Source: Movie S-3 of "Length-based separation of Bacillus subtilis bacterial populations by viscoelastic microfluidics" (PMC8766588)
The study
The authors push rod-shaped B. subtilis, a mix of single rods and chains about 0.8 µm wide and 1.2 to 24.6 µm long, through a straight microchannel (20 µm wide, 50 µm high). The cell suspension enters from the side and a polymer (PEO) sheath fluid from the middle. They study how cells move sideways under different flow conditions.

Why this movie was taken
It shows cells reaching the outlets. Cells (strain ATCC 6633) are ethanol-fixed, so not alive, and stained with methylene blue; there is no fluorescent marker. One view of the widened channel end, with outlets labelled O1 to O4 of seven; O1 is nearest the side wall, O4 is on the channel centreline. Printed settings: sample flow 5 µL/min, sheath flow 40 µL/min, PEO 100 ppm, channel length 15 mm. High-speed camera, 30 µs exposure; frame interval not given. Scale bar 40 µm.

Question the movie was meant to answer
What paths do cells of different lengths take here, and through which outlets do they leave?

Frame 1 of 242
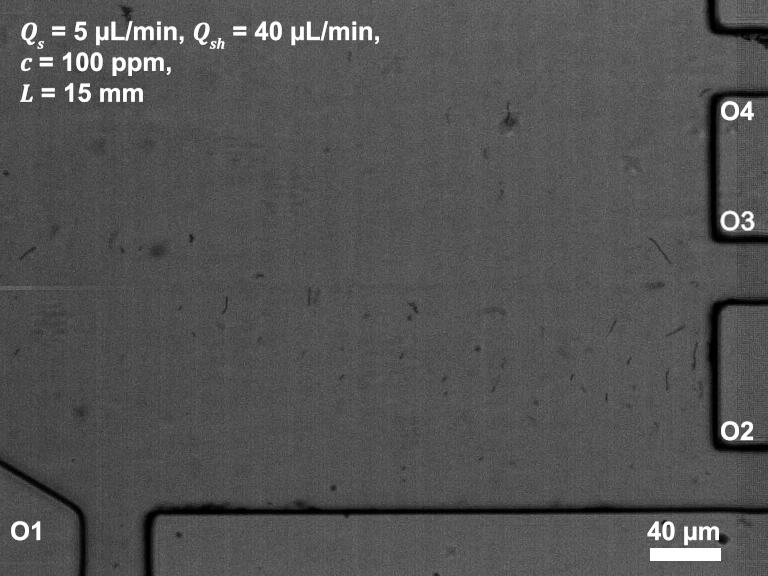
The cells are ethanol-fixed Bacillus subtilis, so flagella and growth play no part and the flow does all the moving. Their peptidoglycan wall still holds the rod shape. In living cultures, chains form when daughter cells divide but autolysins do not cut the shared septal wall, so length varies far more than width. Methylene blue, a cationic dye that binds nucleic acids and other anionic cell components, makes the cells absorb light and look dark.

Cells enter the channel beside the walls, with PEO sheath fluid in the middle. In other viscoelastic flows, sheared polymer coils stretch and create uneven normal stresses that push particles toward low shear at the centreline, more strongly for larger ones. The test is whether longer rods and chains travel farther inward over 15 mm, and so leave through outlets nearer O4.

In this frame the cells are already spread across the expansion. Short rods of a few micrometres are scattered mostly between the side wall and the level of O3. A rod about 17 µm long, probably a chain, lies in line with the O3 opening, and several intermediate rods approach the divider between O2 and O3. Few clear cells lie in line with O4. Rods point in varied directions, so alignment is not uniform here. One frame cannot show paths, and some blurred marks may be out-of-focus cells or stuck debris.

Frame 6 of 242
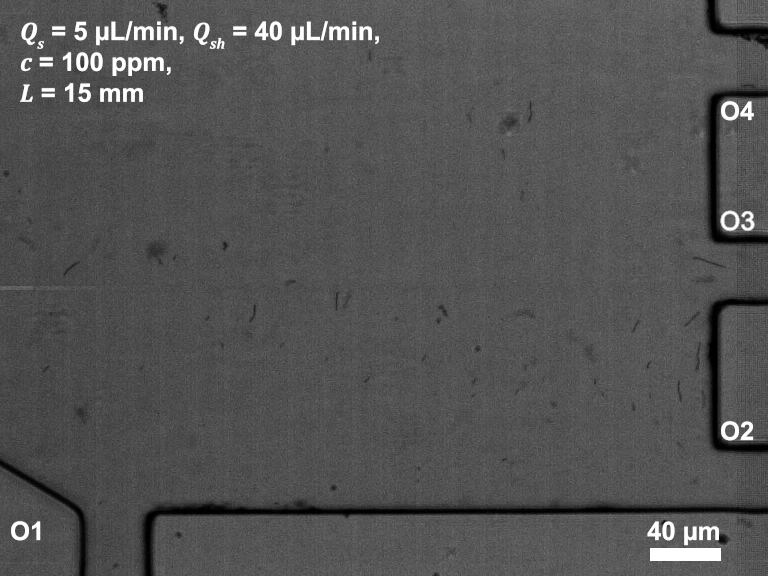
The flow carries the fixed rods through the expansion and turns them as it spreads and converges. The roughly 17 µm rod or chain opposite O3 enters that outlet, swinging from about 50° to under 20° off the outlet axis and advancing about 28 µm. In the middle of the expansion, rods move only about 16 µm, many lying crosswise. Spreading flow slows and stretches sideways, which probably turns rods across it; converging flow at the outlet stretches lengthwise and realigns them. A rod facing the O2–O3 divider barely moves, as expected near a stagnation point.

Several rods drift slightly toward the side wall, probably following diverging streamlines; inward migration would have occurred upstream. A roughly 12 µm rod nearer the centreline separates from a stationary dark mark, so that mark is stuck material, as suspected. Ahead of it, a rod of about 8 µm rounds the O3–O4 divider and enters O4 lengthwise. The longest cell so far leaves through O3 while a shorter one takes the more central outlet, so length sorting is not yet established.

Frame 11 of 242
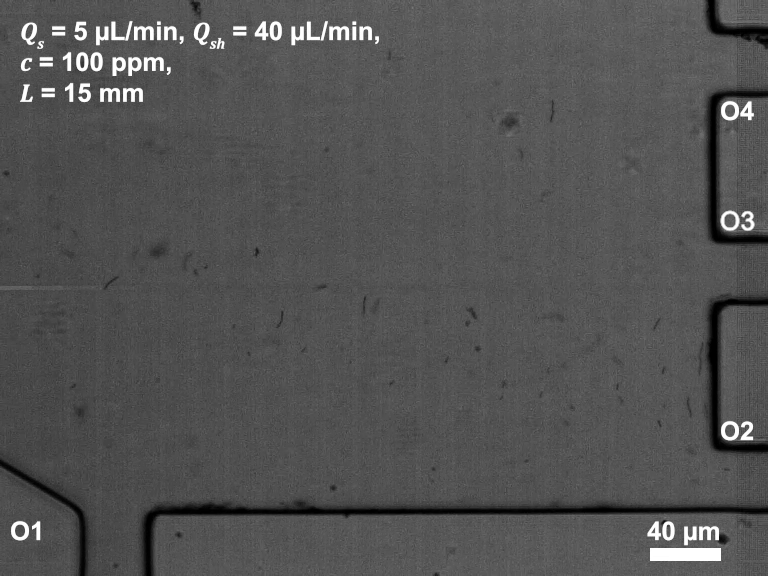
The flow around the O2–O3 divider now splits rods of similar length, so outlet choice here depends on which side of the dividing streamline a cell arrives. The roughly 17 µm rod or chain and a blurred companion leave through O3. A rod about 11 µm long, which lay obliquely in front of the divider, slides around its O3-side corner and flattens toward the outlet axis, consistent with converging flow realigning it. A rod of similar length just below drifts about 10 µm toward O2, while the longer one against the divider face hardly moves, supporting the stagnation-point reading.

Rods nearer the channel mouth advance about 22 µm, but those farther into the expansion only about 12–17 µm, as expected when flow slows on spreading. Many remain crosswise, including the rod nearer the centreline. Several short rods drift toward O2, but with intermediate rods heading both ways, any length sorting would be a statistical bias rather than a sharp cutoff.

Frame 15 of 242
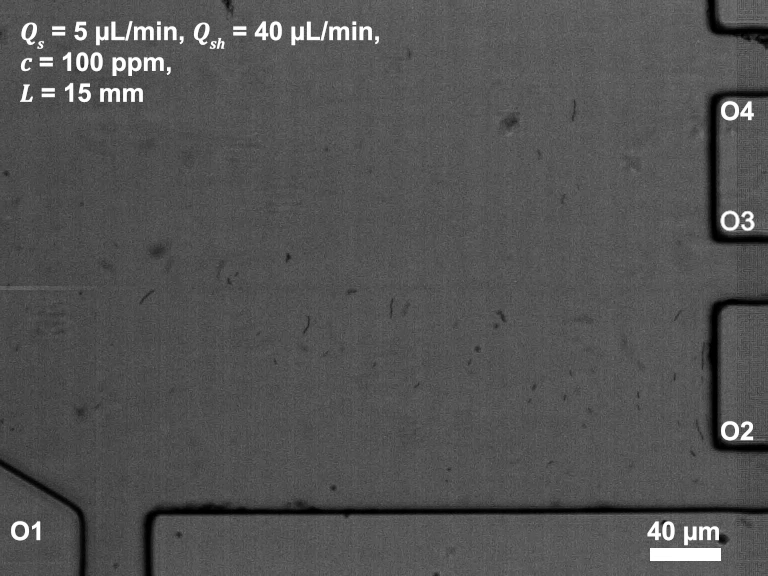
The flow keeps holding the fixed rods at steady angles instead of tumbling them. A crosswise rod about 10 µm long, mid-expansion, advances about 15 µm and stays crosswise, as does the roughly 12 µm rod nearer the centreline. Simple shear would tumble rods periodically, so this supports sideways stretching by the spreading flow, although the interval is short. A bent cell body further on keeps its kink as it moves, probably a chain bent at a septum or two touching cells; the wall and junction apparently resist straightening here.

Around the O2–O3 divider, a short rod drifts about 5 µm toward O3 while longer rods beside it slide toward O2, and the rod against the divider face still barely moves. So short cells are not confined to outer outlets, and position on arrival still decides the exit. The 12 µm rod near the centreline looks bound for O4, but has not reached it.

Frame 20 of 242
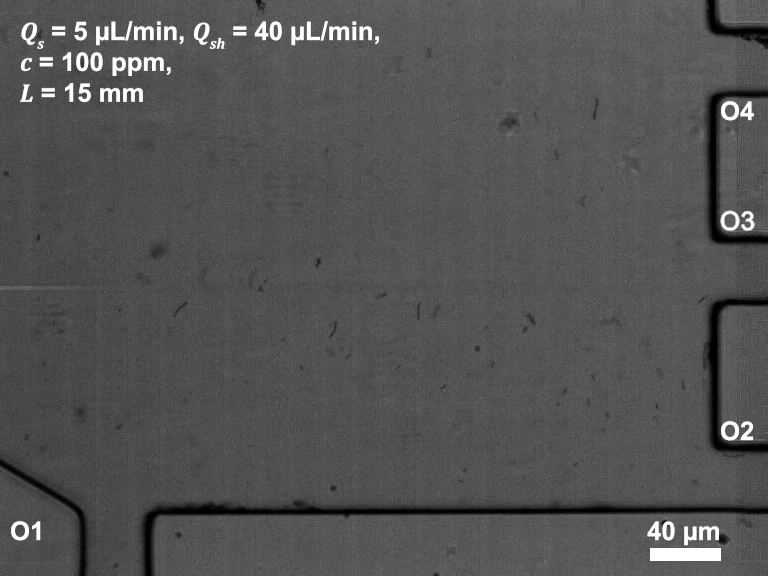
The diverging flow still sets the exits, and two rods around the O2–O3 divider show it. A rod about 6 µm long slides roughly 16 µm around the O3-side corner and flattens toward the outlet axis as it reaches O3, while the longer rods by the O2-side corner leave through O2. That is the reverse of a simple length rule.

Near the centreline, the 12 µm rod advances about 12 µm, still crosswise, and now faces the O3–O4 divider close to its O4 corner. Several short rods move at similar speed nearby, so short cells also reach this inner stream.

Orientation is not uniform: one slightly blurred rod in mid-expansion stays nearly lengthwise while neighbours stay crosswise. It may lie at another depth, where shear across the channel height competes with sideways stretching.

The roughly 15 µm rod facing the O2–O3 divider still creeps toward the wall, by under 1 µm here and less with each interval. A steady slowing on approach is what stagnation flow would give; it lies crosswise and nearly touches, so it could now adhere, beside material already stuck there.

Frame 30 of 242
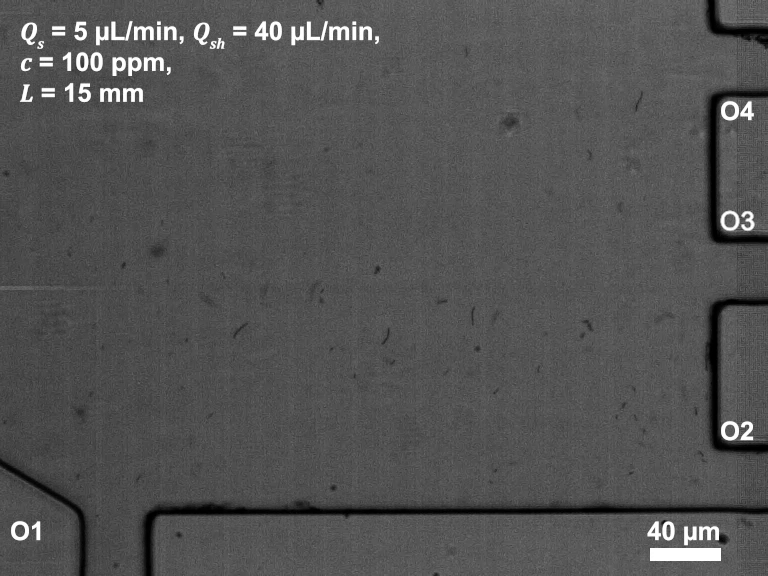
The converging flow into O4 is starting to capture the roughly 12 µm rod near the centreline. The rod advances about 24 µm, drifts about 4 µm inward and begins to tilt, its inner end leading, now level with the O4 corner of the divider. This supports the O4 route, but the rod has not yet entered. A short rod farther from the centreline, facing the O3–O4 divider, advances only about 18 µm, probably because the flow is braked ahead of that wall.

In the stream toward O3, several crosswise or oblique rods advance about 30–34 µm with little turning. The one farthest upstream also drifts about 12 µm toward the side wall as the flow spreads. Two lengthwise rods there, one sharp, keep their angle too, so being at another depth is not the only explanation for them.

Short rods near O2 slide toward it, while the clear rods of about 10 µm lie farther inward. That hints at a length bias, but from few cells.

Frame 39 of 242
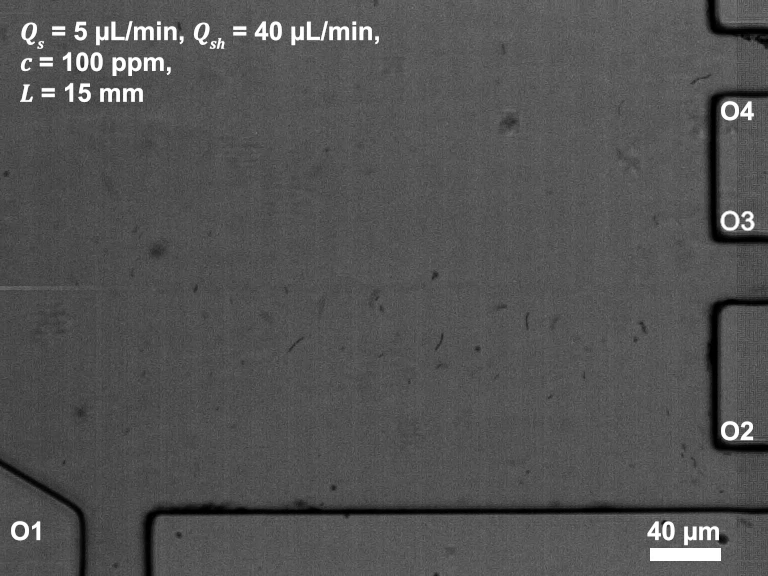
The converging flow draws the roughly 12 µm rod to the mouth of O4, where its leading tip is about to enter, strongly supporting the O4 route. The rod advances about 35 µm, faster than before, and shifts about 13 µm inward. It swings from steeply crosswise to about 25° off the outlet axis, turning most in the last few frames. Accelerating flow probably pulls harder on its leading end, so this inward shift reflects outlet suction rather than migration.

Beside it, two faint short rods facing the O3–O4 divider advance only about 18–24 µm and begin to part, one inward toward O4 and the other about 6 µm toward O3. Short cells therefore also reach the inner dividing streamline.

The rods of about 10 µm in mid-expansion still advance about 30 µm with little turning, and the kinked cell keeps its bend. Several short rods reach the O2-side corner, adding to the hinted length bias, though the inner short cells show overlap.

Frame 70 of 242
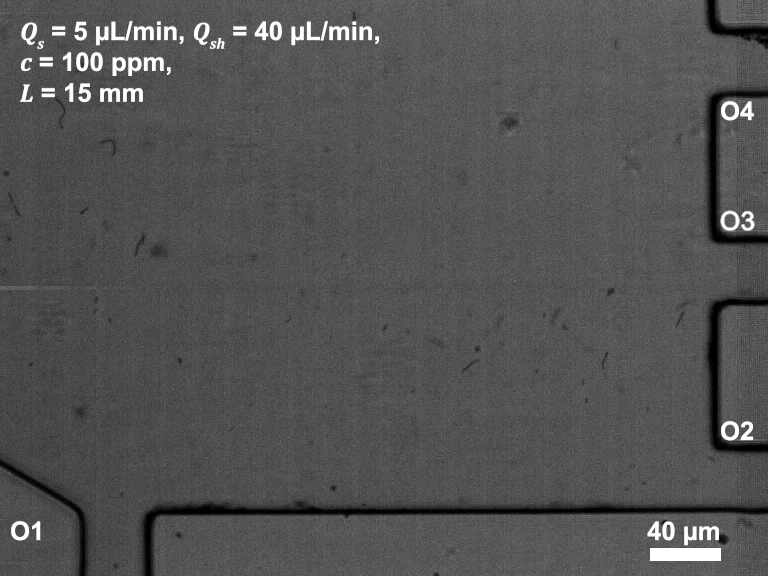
The flow now brings in long cells well inside the main stream of short rods, the clearest sign so far of a length bias. A hooked chain of about 15 µm along its bend, a curved one of about 18 µm and a straight rod of about 13 µm enter level with the O3–O4 divider, while mostly shorter cells enter nearer the side wall. That fits stronger inward elastic migration upstream. Several short rods travel with the group, though, including two of 6–8 µm that enter end to end with a gap between them.

The straight rod advances about 72 µm in 15 frames and drifts about 19 µm outward, faster than rods farther along, as expected before spreading slows the flow. Its entry position therefore does not equal its exit. It also catches up with a short rod that entered separately ahead of it, and the two now overlap; different depths in the channel probably give them different speeds. The hook persists throughout; lengthwise compression in the spreading flow may have buckled the chain, or it was already bent when fixed.

The 12 µm rod left through O4 by frame 42, and a faint rod of about 7 µm followed it by frame 58. The kinked cell entered O3 by frame 54, still in one piece. At the O2–O3 divider, a crosswise rod of about 10 µm now approaches the O3-side corner.

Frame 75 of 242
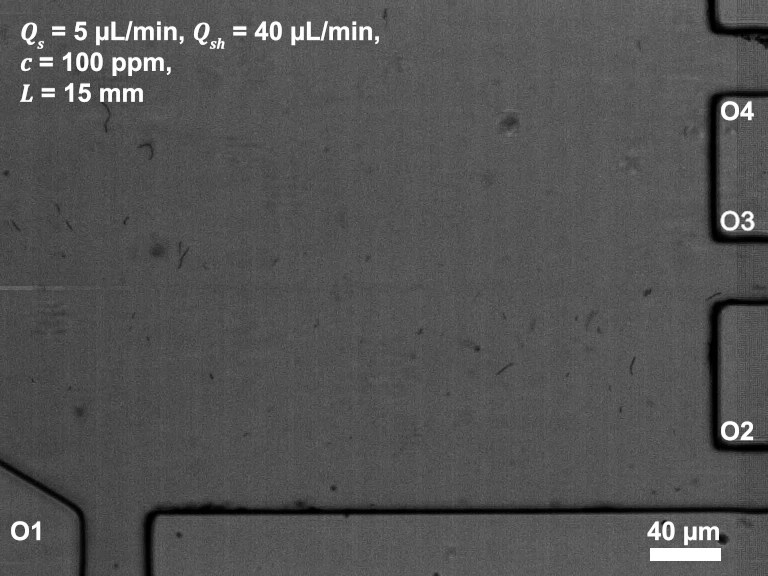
The flow now carries the 13 µm straight rod past the short rod it had overlapped. The two briefly look like a Y as they cross, then the short rod falls behind. They entered apart, so this is one cell overtaking another, probably at a different depth, and not a chain opening. The two rods of roughly 6–8 µm that entered end to end move farther apart across the stream, as sideways stretching would produce. The inner group therefore mixes three long cells with several short ones, so any length bias is partial.

The hooked and curved chains remain the longest cells at the inner edge. They advance about 21–25 µm with little outward drift and stay bent, though the hook turns slightly and may be opening.

At the O2–O3 divider, the crosswise rod of about 10 µm slips around the O3-side corner, shifting some 12 µm inward and swinging toward the outlet axis as it enters O3. That repeats the realignment by converging flow and adds another intermediate cell to O3.

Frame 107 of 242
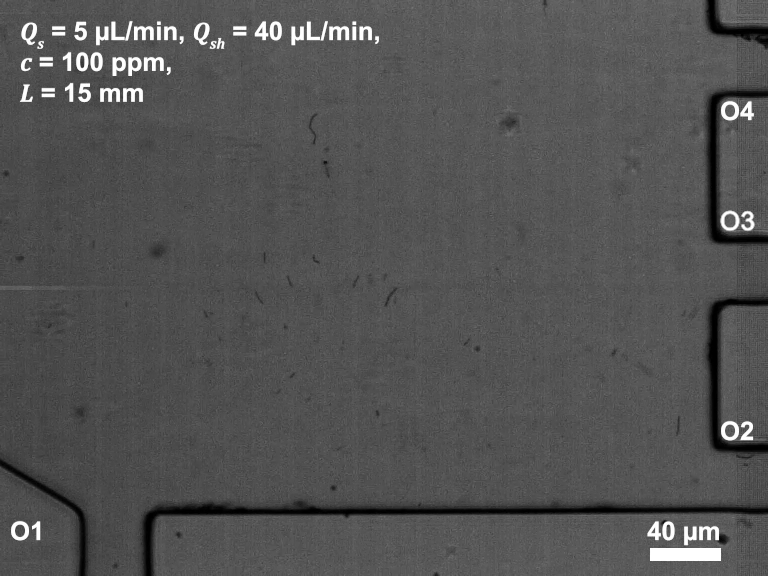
The flow appears to roll the two bent chains about their long axes as well as carry them, so the hook's slight turn is better explained by rolling than by the opening I suggested. The curved chain's bulge flattens and then reappears on the opposite side. The hook foreshortens to a straight tail with a dark tip, probably its bent arm seen end-on, where dye absorbs over a longer path. Rigid bent bodies rolling in shear across the channel height would look like this, though some bending is possible.

Both chains advance about 98–114 µm yet drift only 6–10 µm outward, and still face the O3–O4 divider. The overtaking rod, about 12 µm long, draws well clear of its 6 µm neighbour; these and the two rods behind them fan outward toward O3.

At the O2–O3 divider, one rod of about 10 µm slides along the face and into O2, while another turns crosswise behind it and a blurred rod of similar length enters O3. Intermediate cells thus leave through both O2 and O3. A rod of about 6 µm rounds the O3–O4 divider into O4, so short cells share the innermost outlet, but the longest chains keep the inner position.

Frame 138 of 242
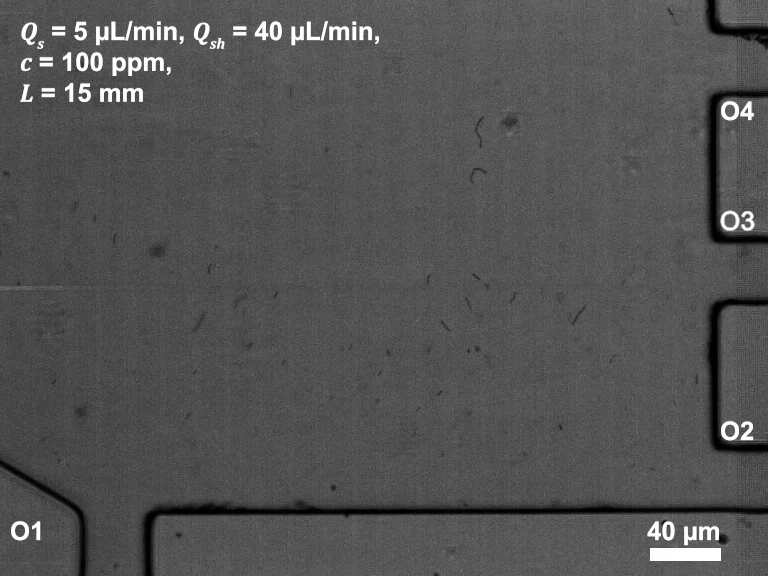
The flow has turned the hooked chain's bent arm back into view, which supports rolling over straightening. The arm, seen almost end-on before, reappears within about five frames pointing toward the outlets, then changes little, so rolling has apparently slowed. The chain's wall and septa evidently hold the bend. Both bent chains advance about 83–92 µm at a nearly steady pace, roughly 16–17 µm per five frames once repeated frames are discounted, so spreading slows them little over this stretch. They drift outward only about 2–3 µm and still face the O3–O4 divider, so their exit is undecided.

The loose group of rods that followed different streamlines fans outward by about 10–16 µm. Its roughly 12 µm member now faces the O2–O3 divider just below the O3-side corner, tilted with its inner end leading. A blurred newcomer of about 13 µm swings outward by some 30 µm toward the same divider, perhaps at another depth. Ahead of them, a rod of about 10 µm and a blurred one of similar length leave through O2, while two out-of-focus bodies slide past the O3–O4 divider into O3. Rods this long therefore overlap with short cells in the outer stream; only the two bent chains clearly keep the inner path.

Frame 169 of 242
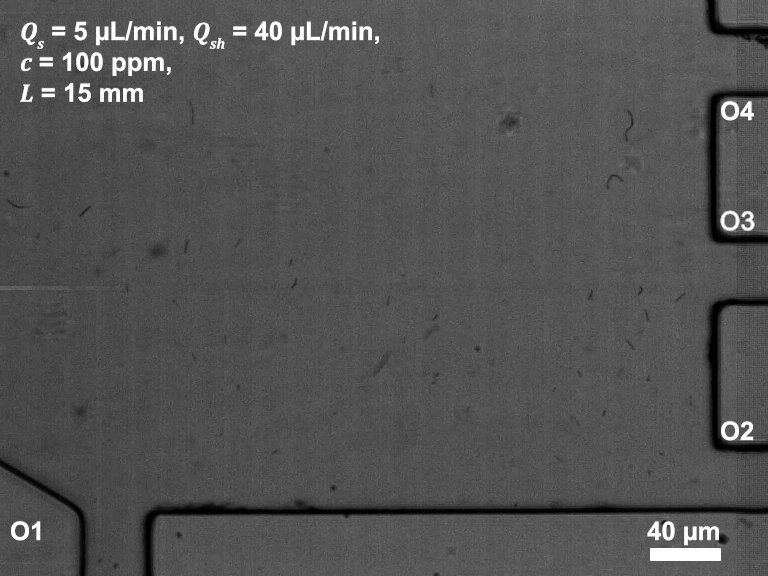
The flow now draws the two bent chains apart as they near the O3–O4 divider. The curved chain advances about 85 µm and drifts about 4 µm inward toward O4, while the hook advances about 77 µm and drifts about 4 µm outward. Their gap widens from about 23 to 31 µm, so a dividing streamline probably runs between them, although neither has exited.

The curved chain's bulge flattens, then reappears on the outlet-facing side, as rolling would produce, though flexing is not excluded. The hook holds its shape, so the slowed rolling I described applies to it alone.

At the O2–O3 divider, the roughly 12 µm rod slips around the O3-side corner, shifting about 13 µm inward and turning lengthwise as it enters O3. The blurred 13 µm cell keeps fanning outward, by about 24 µm, toward the same divider.

Upstream, a faint, curved cell of about 14 µm enters still farther inward, adding support for a length bias among the longest cells.

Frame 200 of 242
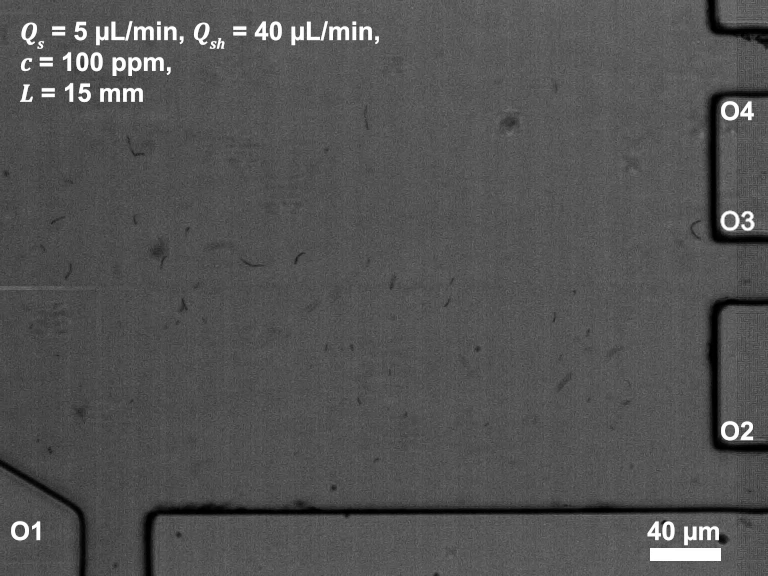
The dividing streamline now separates the two bent chains, so chains of similar length can take different exits. The curved chain swings lengthwise at the O4-side corner, its leading end inside O4, and is gone soon after, the longest cell yet to leave through O4. The hook advances about 46 µm and slows against the divider face, while its outward slide speeds up to about 27 µm in total. It also turns by roughly 90° and is now at the O3-side corner, so O3 is likely but not reached.

An L-shaped chain of about 17 µm enters level with the O3–O4 divider, and the faint cell that came in farther inward holds its line, both favouring a length bias. A pale neck along the L, away from its bend, probably marks a junction between two member cells. Yet a short rod still nearer the centreline is heading for O4, and a curved chain of about 12 µm has fanned outward some 33 µm to face O3.

Two rods joined as an open V fold together as they advance, as sideways stretching would align their arms. They keep moving as one, unlike the pair that crossed earlier, so they may be a folded chain or adhering cells.

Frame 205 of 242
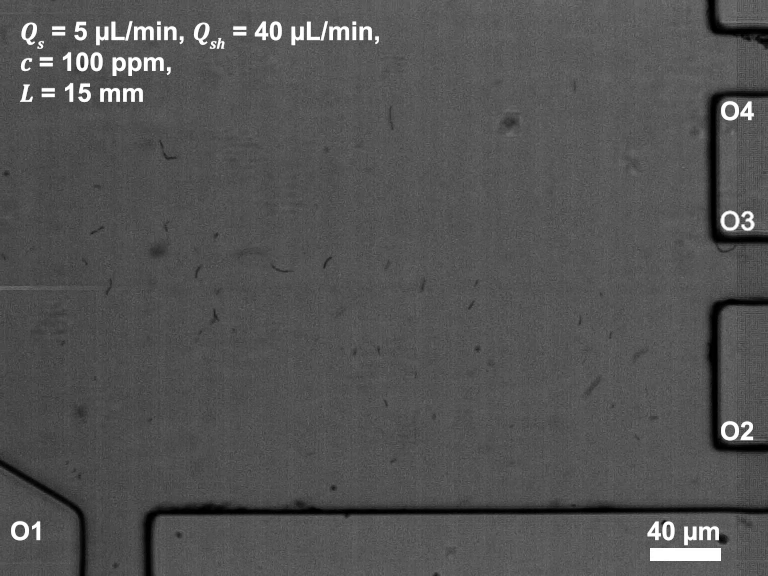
The converging flow carries the hooked chain into O3, completing the split of the two bent chains: the curved one left through O4, its similar-sized partner through O3. The hook advances about 16 µm and shifts about 11 µm outward around the O3-side corner, turning about 90° so its open side now faces the divider's side wall. It follows the bending streamlines without losing its curve, as expected of a stiff, fixed cell wall. It hugs that wall, probably because it arrived almost on the dividing streamline, but still moves, so it has not stuck.

The flow slows from about 23 µm of advance upstream to 16 in mid-expansion and 10–11 near the O4 corner. The L-shaped chain advances about 19 µm with its bend unchanged, and the faint long cell about 14 µm with no visible drift; both still face the O3–O4 divider. The V-shaped pair folds narrower but stays joined, drifting about 6 µm outward. Long cells favour inner routes but share no single exit.

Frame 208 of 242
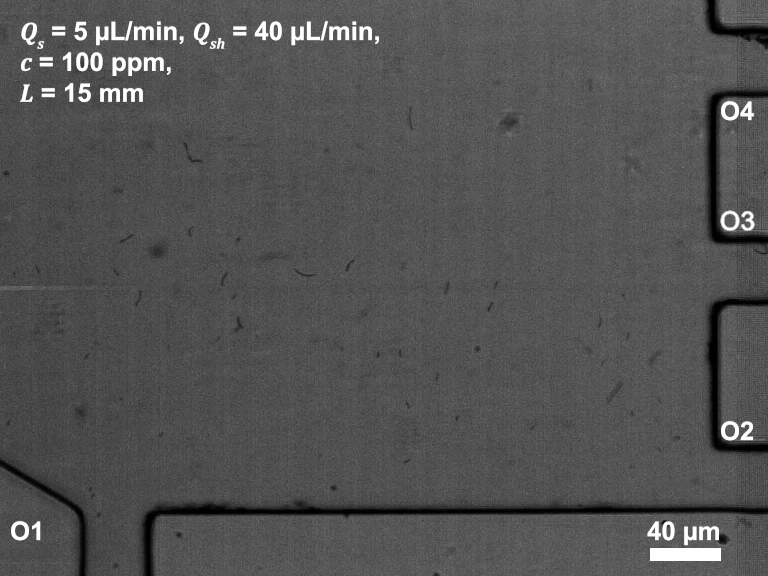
The converging flow speeds the hooked chain deeper into O3. The chain covers about 20 µm while the L-shaped chain upstream covers about 14; over the previous interval the hook was the slower of the two. This confirms that it never stuck to the divider wall.

Upstream, the flow still spreads and keeps bending paths outward. A straight rod entering the expansion advances about 17 µm, drifts about 5 µm outward and tilts from roughly 20° to 30° off the outlet axis, as sideways stretching would produce. The joined V-shaped pair drifts outward by a similar amount and narrows further without parting. The L-shaped chain drifts only about 2 µm and the faint long cell not measurably, so both keep their inner lines, exits undecided.

Near the side wall, a few small specks, probably the shortest cells, follow the slanted wall and turn into O1. No clearly long cell joins them, which adds modestly to the length bias.

